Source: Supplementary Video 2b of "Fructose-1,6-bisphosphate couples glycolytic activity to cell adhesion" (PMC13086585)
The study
The authors deplete individual proteins with siRNA in cultured human cells, including enzymes of glycolysis, and examine focal adhesions (the structures that attach a cell to the extracellular matrix), the actin cytoskeleton and cell shape.

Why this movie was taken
It is part of the live imaging of focal adhesion dynamics. U-2 OS human sarcoma cells stably express eGFP–paxillin, which marks focal adhesions. They were transfected with siRNA against aldolase A, a glycolytic enzyme that splits fructose-1,6-bisphosphate; Video 2a is the matching control with scrambled siRNA. Cells were seeded on Geltrex-coated glass 4 h before the experiment and filmed by TIRF microscopy, which images the part of the cell close to the glass. Single panel, one channel, apparently shown with inverted grey levels (dark = eGFP–paxillin signal). One frame every 2 min for 4 h; the printed clock runs from 0 to 240 min. There is a scale bar, but its length is not stated for the movie.

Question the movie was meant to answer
How do focal adhesions behave over time in cells depleted of aldolase A, compared with control cells?

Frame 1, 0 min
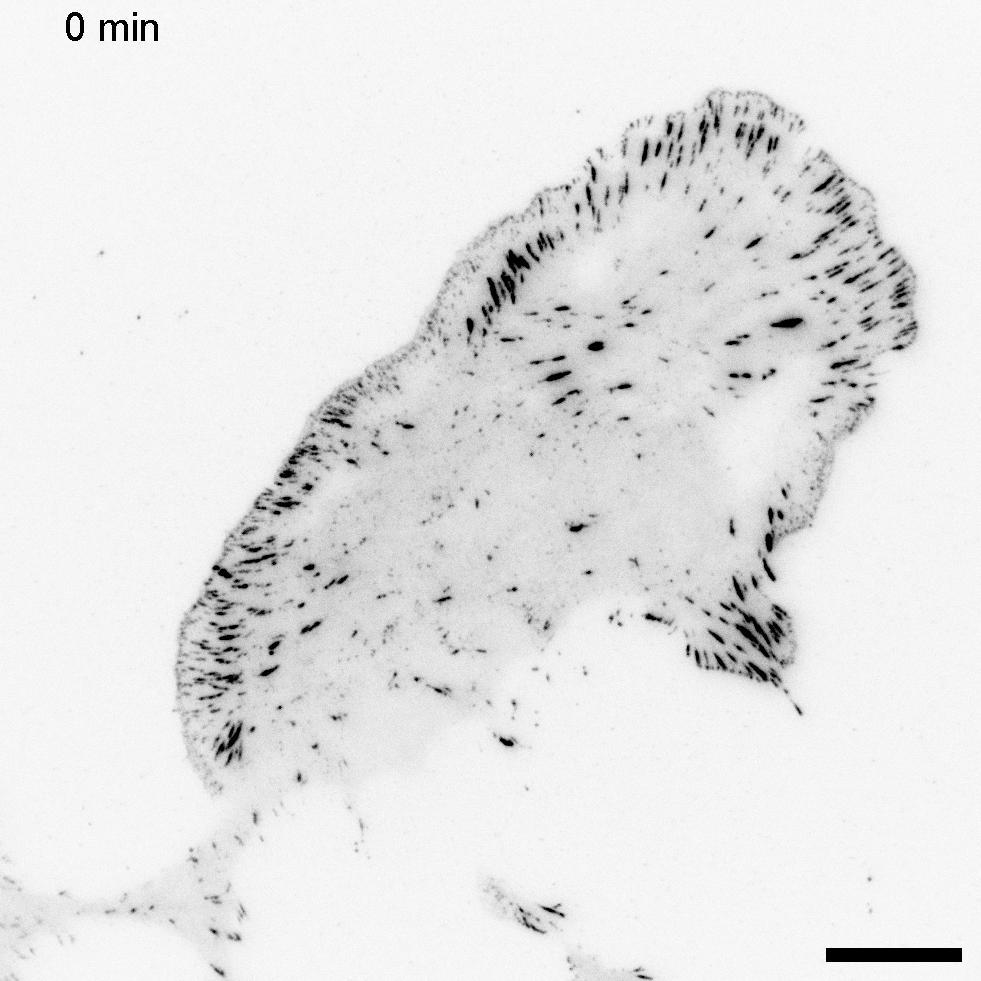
Focal adhesions are the sites where this U-2 OS cell grips the Geltrex: integrins bind matrix outside, while paxillin, talin and vinculin link them to actin inside. In migrating cells generally, small nascent adhesions form under the lamellipodium, and those loaded by actomyosin tension elongate and mature; the rest turn over, and older ones must disassemble as the cell advances. Here aldolase A has been depleted, so the movie asks whether losing this glycolytic enzyme, through less ATP or through a more direct effect on actin or signalling, changes that cycle; the answer needs the scrambled control.

Four hours or more after seeding, the cell is well spread and apparently polarised. Its long convex margin carries a rim of fine eGFP–paxillin dots, probably nascent adhesions, with a dense band of elongated, mature ones just behind, mostly pointing toward the edge as expected if stress fibres pull inward. Larger, sparser plaques persist under the cell body, and coarse parallel adhesions crowd a corner beside the concave, adhesion-poor margin, which suggests a tensioned rear or side anchor. Adhesion assembly and maturation are therefore clearly possible after this siRNA treatment, though knockdown in this particular cell cannot be judged, and turnover cannot be read from one frame.

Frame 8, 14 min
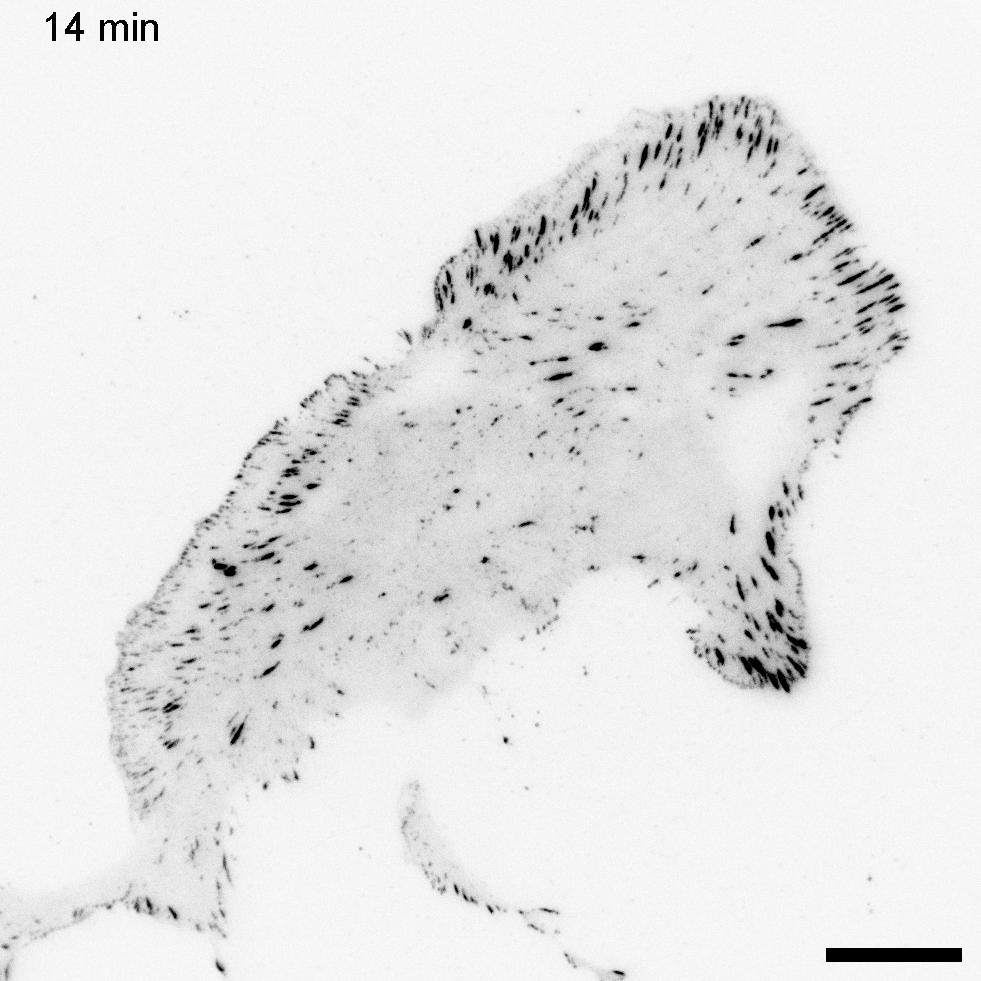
The cell is advancing mainly at the lower end of its convex margin, where the adhesion cycle is clearly running. The lamellipodium moves outward steadily over the 14 min and lays down fresh paxillin dots, while the prominent plaques that began near the edge stay in place on the matrix and end up well behind it. Many finer adhesions between them fade, so the dense band thins: some adhesions turn over as the edge passes and a subset persists, probably those still held under actomyosin load.

Elsewhere the edge retracts. From about 8 min the lamellipodium withdraws midway along the convex side, opening a notch, and also along the opposite flank. On the upper margin the edge falls back onto coarse adhesions, then a thin sheet re-extends by 14 min, suggesting cycles of protrusion and contraction. The corner's thin tail retracts by 8 min while its coarse cluster holds, which fits an anchor under tension. Aldolase A depletion has therefore not abolished protrusion or turnover here; their rates still need the control.

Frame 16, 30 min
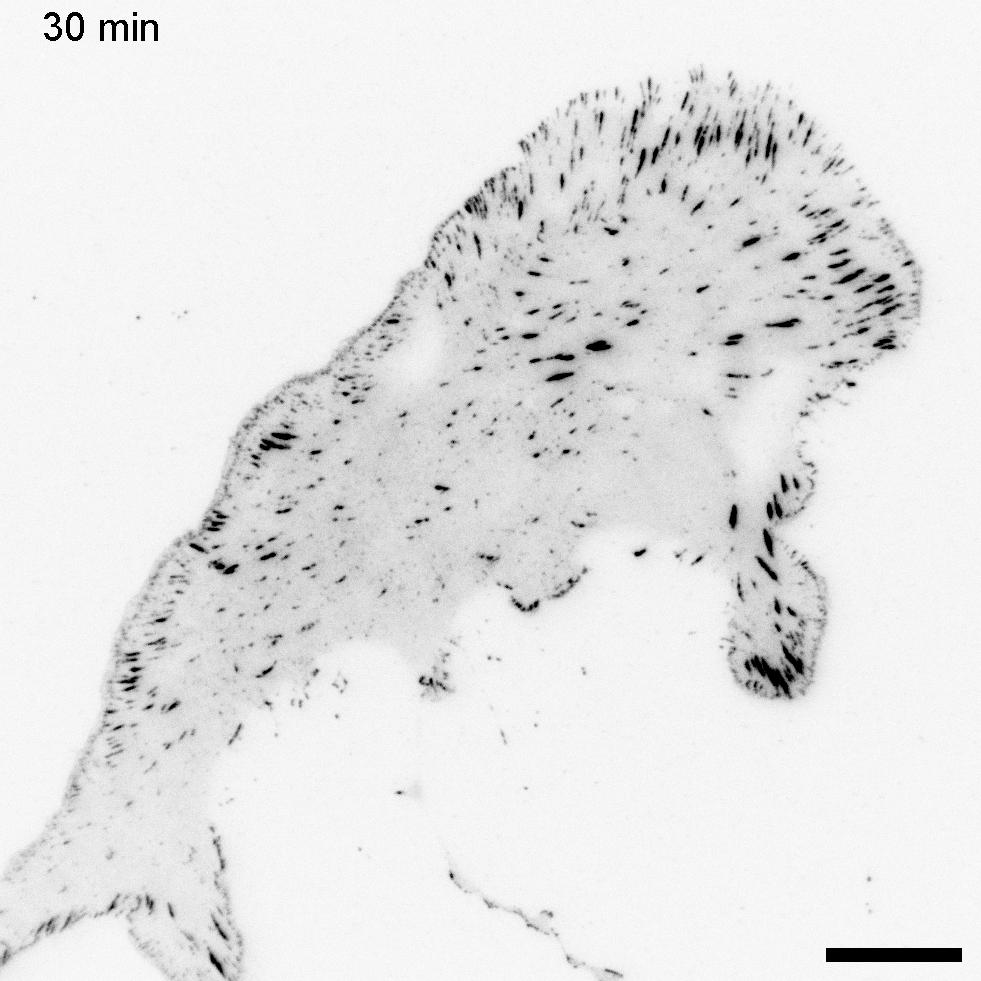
Protrusion has shifted to the upper lobe, and the adhesions there run through the cycle in order. From 14 to about 22 min the lamellipodium spreads as a broad sheet dotted with fine paxillin, leaving the coarse band in place on the matrix behind it. By 28–30 min that new zone holds elongated, radial adhesions reaching a ragged, slowed edge, while part of the old band thins. This fits nascent adhesions maturing as protrusion slows and actomyosin load rises, though tension is not imaged.

The notch refills with lamellipodium, while the lower front stalls as its peripheral adhesions coarsen by 20–24 min, then grows a thin rim again. Beyond it, the narrow arm that leads out of view fills and widens into a lower lobe, apparently continuous with the body. The edge therefore cycles locally rather than advancing as one.

Several central plaques persist, so turnover is selective. The corner narrows around its anchored cluster and sprouts lamellipodia on its outer flank, so this anchor has not released. Facing the concave margin, a separate paxillin-rimmed sheet on the matrix collapses at 24–28 min, leaving a faint fibre with a few adhesions still in place.

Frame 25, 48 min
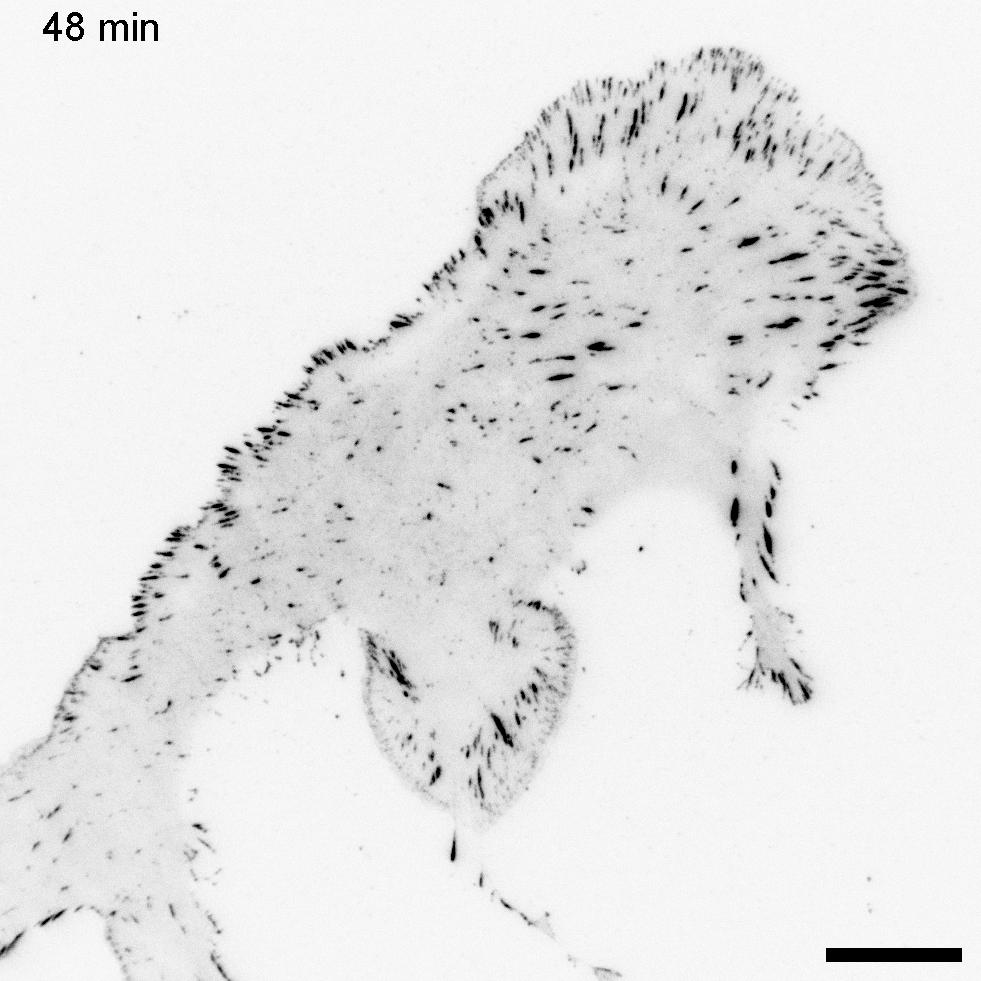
The cell is redistributing its protrusion: the former rear is now making a front while most of the long convex side pulls in. The front starts at 30–32 min from a paxillin cluster on the concave margin, where a faint retraction fibre meets it, and becomes a broad lobe by 48 min. Fine dots line its rim from the start. Its largest early adhesion grew from a paxillin streak already stranded on the matrix: the lamellipodium reaches it by 34 min, and within about 4 min it is a long, coarse adhesion. Adhesions of filopodia likewise elongate when a lamellipodium overruns them (PMC4167701). Other adhesions form within the sheet and elongate by 38–42 min. Local Rac–Arp2/3 activation is a probable cause, but is not imaged. Beside the lobe, a coarse cluster on a small bud builds by 34–38 min and is nearly gone by 48.

Along the convex side, the thin lamellipodial rim is lost by about 40 min. The edge withdraws onto coarse peripheral adhesions, as expected if contractility outweighs actin assembly there. The upper lobe runs another cycle: a nearly adhesion-free sheet at 40–42 min, then fine and radial adhesions by 48.

The corner anchor is now weakening: its coarse cluster thins and its pad shrinks, although its tip still holds. Several central plaques stay fixed, so turnover remains selective.

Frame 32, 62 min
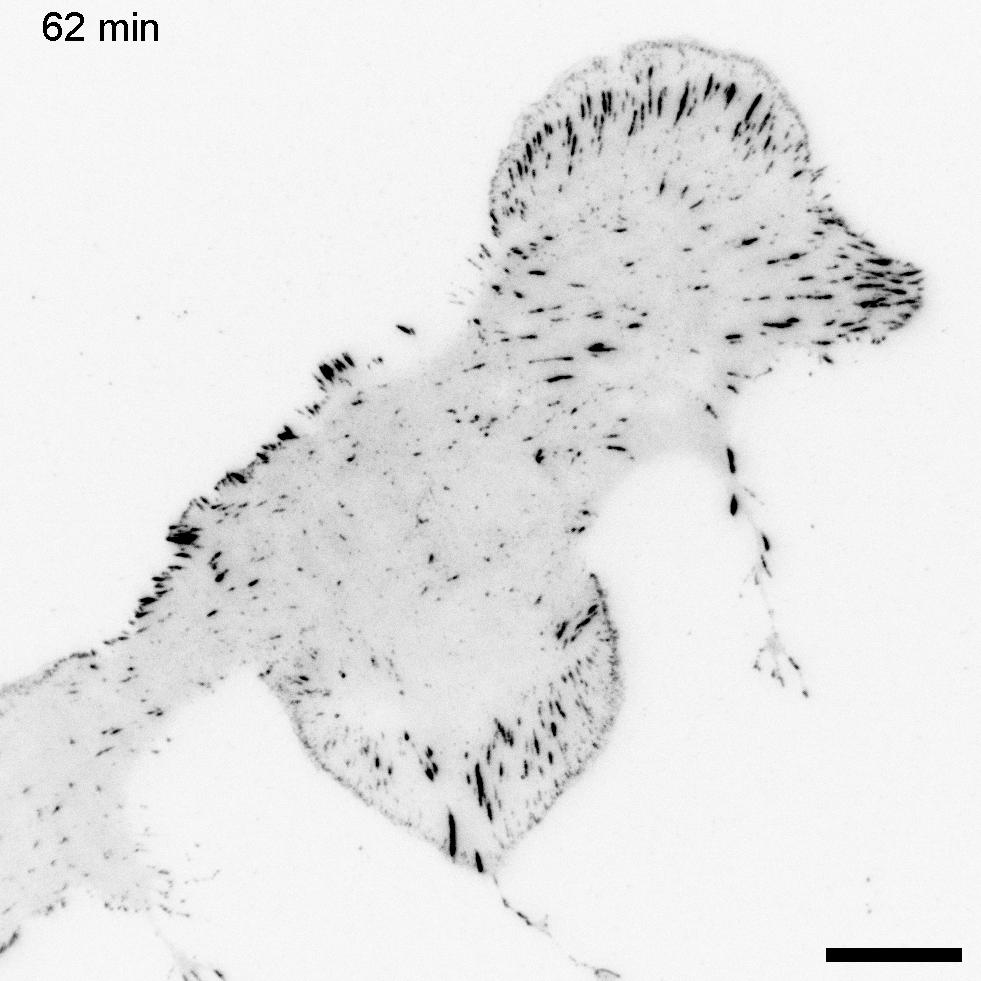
The new front on the former rear has become the cell's most active protrusion, and it remodels its grip as it widens. As the lobe's edge sweeps sideways and outward, the coarse cluster on its inner flank fades almost completely by 62 min. A new cluster condenses at the opposite shoulder within about 4 min, so assembly and disassembly are both brisk here. An adhesion on the thin strand ahead lengthens as the sheet reaches it at about 50 min and is then engulfed, probably as actomyosin load reaches it.

The upper lobe cycles again: its edge falls back onto coarse radial adhesions by 56 min, then a thin, dotted lamellipodium regrows. The flank below it collapses and leaves a tapered point at the cell's side, held by aligned adhesions.

Along the old convex margin, the cell body withdraws faster than its plaques dissolve, stranding some outside, probably on retraction fibres. The former corner anchor beside the concave margin has lost its pad and thins to a beaded strand: cytoplasm has left, but paxillin remains at several sites. Detachment thus appears to lag behind retraction here; whether aldolase loss contributes needs the control.

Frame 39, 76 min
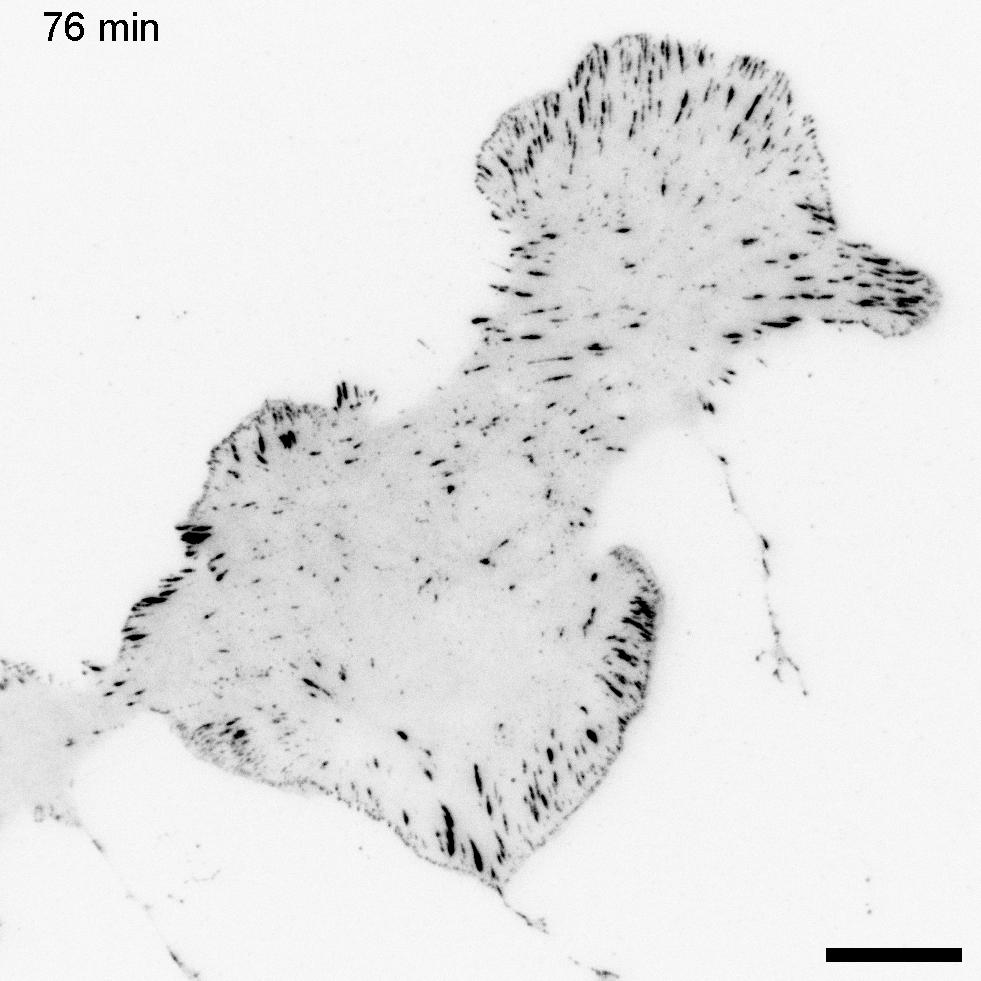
The cell is withdrawing its lower lobe while the new front on the former rear consolidates. The lower lobe drains to a narrow neck and loses most of its adhesions, leaving thin strands, probably retraction fibres. Meanwhile the new front spreads along both flanks. At its outer shoulder, fine paxillin dots become coarse, elongated adhesions by about 72 min, as the earlier cluster behind them thins; maturation probably reflects rising actomyosin load.

The scalloped convex margin also recovers: from about 66–68 min a lamellipodium pushes past one coarse plaque, which stays fixed and is overrun, and new radial adhesions line the sheet by 76 min. The upper lobe completes another cycle, its smooth dotted rim becoming ragged and packed with radial adhesions.

Some stranded plaques do dissolve: the isolated one outside the convex margin disappears and the large ones on the concave-side strand, the remains of the former corner anchor, shrink markedly. Release is thus delayed here, not blocked. The side point narrows to a stalk, but its adhesions hold and its tip sprouts a thin rim.

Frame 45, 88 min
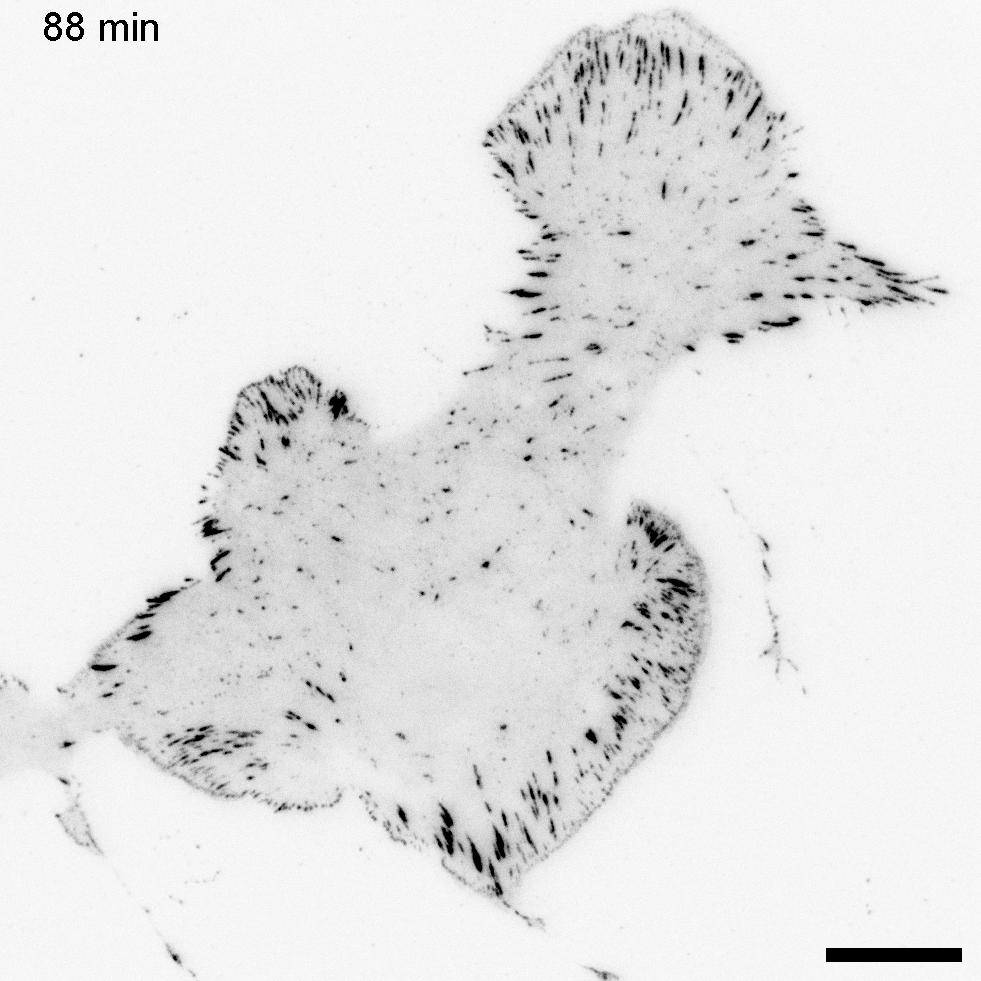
The cell is committing further to the front on its former rear while it lets go elsewhere. That lobe's outer shoulder advances steadily, and its tip curls forward. Fine paxillin dots fill the new rim and elongate within a few minutes, and a fresh cluster condenses at the tip by 86–88 min. Behind them the dense band breaks up and inner plaques fade, so assembly and turnover remain coupled.

The concave-side strand, all that was left of the former corner anchor, is finally released: adhesions at its root disappear by about 82–84 min, its upper part is lost, and the rest stays on the matrix with its paxillin. Since this remnant no longer visibly connects to the cell, the fibre probably broke or pinched off, beyond the slow dissolution seen earlier.

The side point's rim collapses, leaving a spike of converging adhesions that still hold. The upper lobe regrows a smooth lamellipodium by 88 min as its flank toward the side point retracts. Along the convex side, the small lobe extends, while a coarse plaque below it moves inward with the edge, probably sliding under actomyosin tension.

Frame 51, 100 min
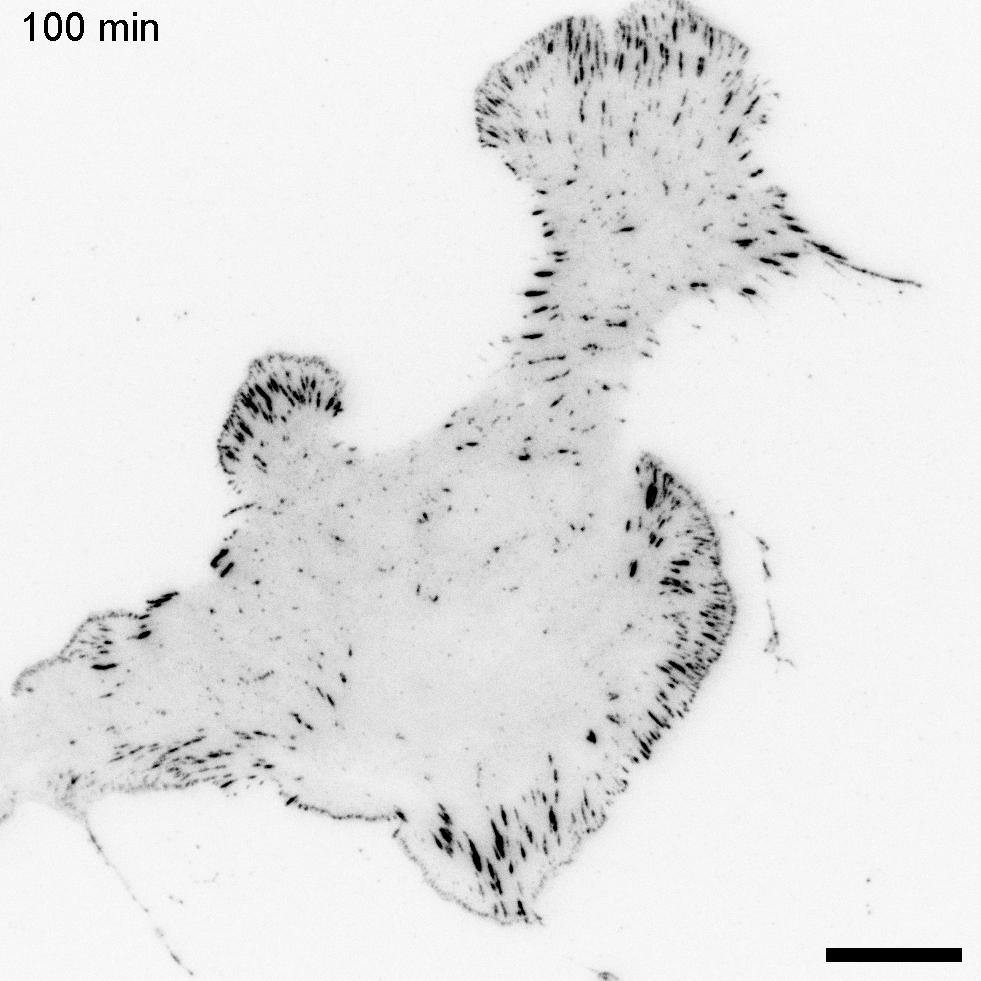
The cell is releasing its side point as it strengthens its grip on the former rear. From about 92 min the point's converging adhesions thin and disappear and the margin beside it retracts, until by 100 min only a fine paxillin-bearing strand, probably a retraction fibre, reaches the old tip. Shorter adhesions now hold at its base, so this anchor is giving way gradually, not snapping off.

On the former rear, the front keeps advancing and its fine dots mature into a dense radial band close behind the rim. The older cluster inside breaks up, while one plaque near the tip enlarges from about 94 min, probably under actomyosin load. At the cell's base, a lamellipodium passes coarse plaques that stay put.

The lower lobe's withdrawal was not final: its neck widens again, a new lamellipodium overtakes old plaques, and adhesions align along it. The upper lobe's rim fills with radial adhesions and develops a cleft. The small convex-side lobe loses flank adhesions, including the coarse plaque that had slid inward, and narrows.

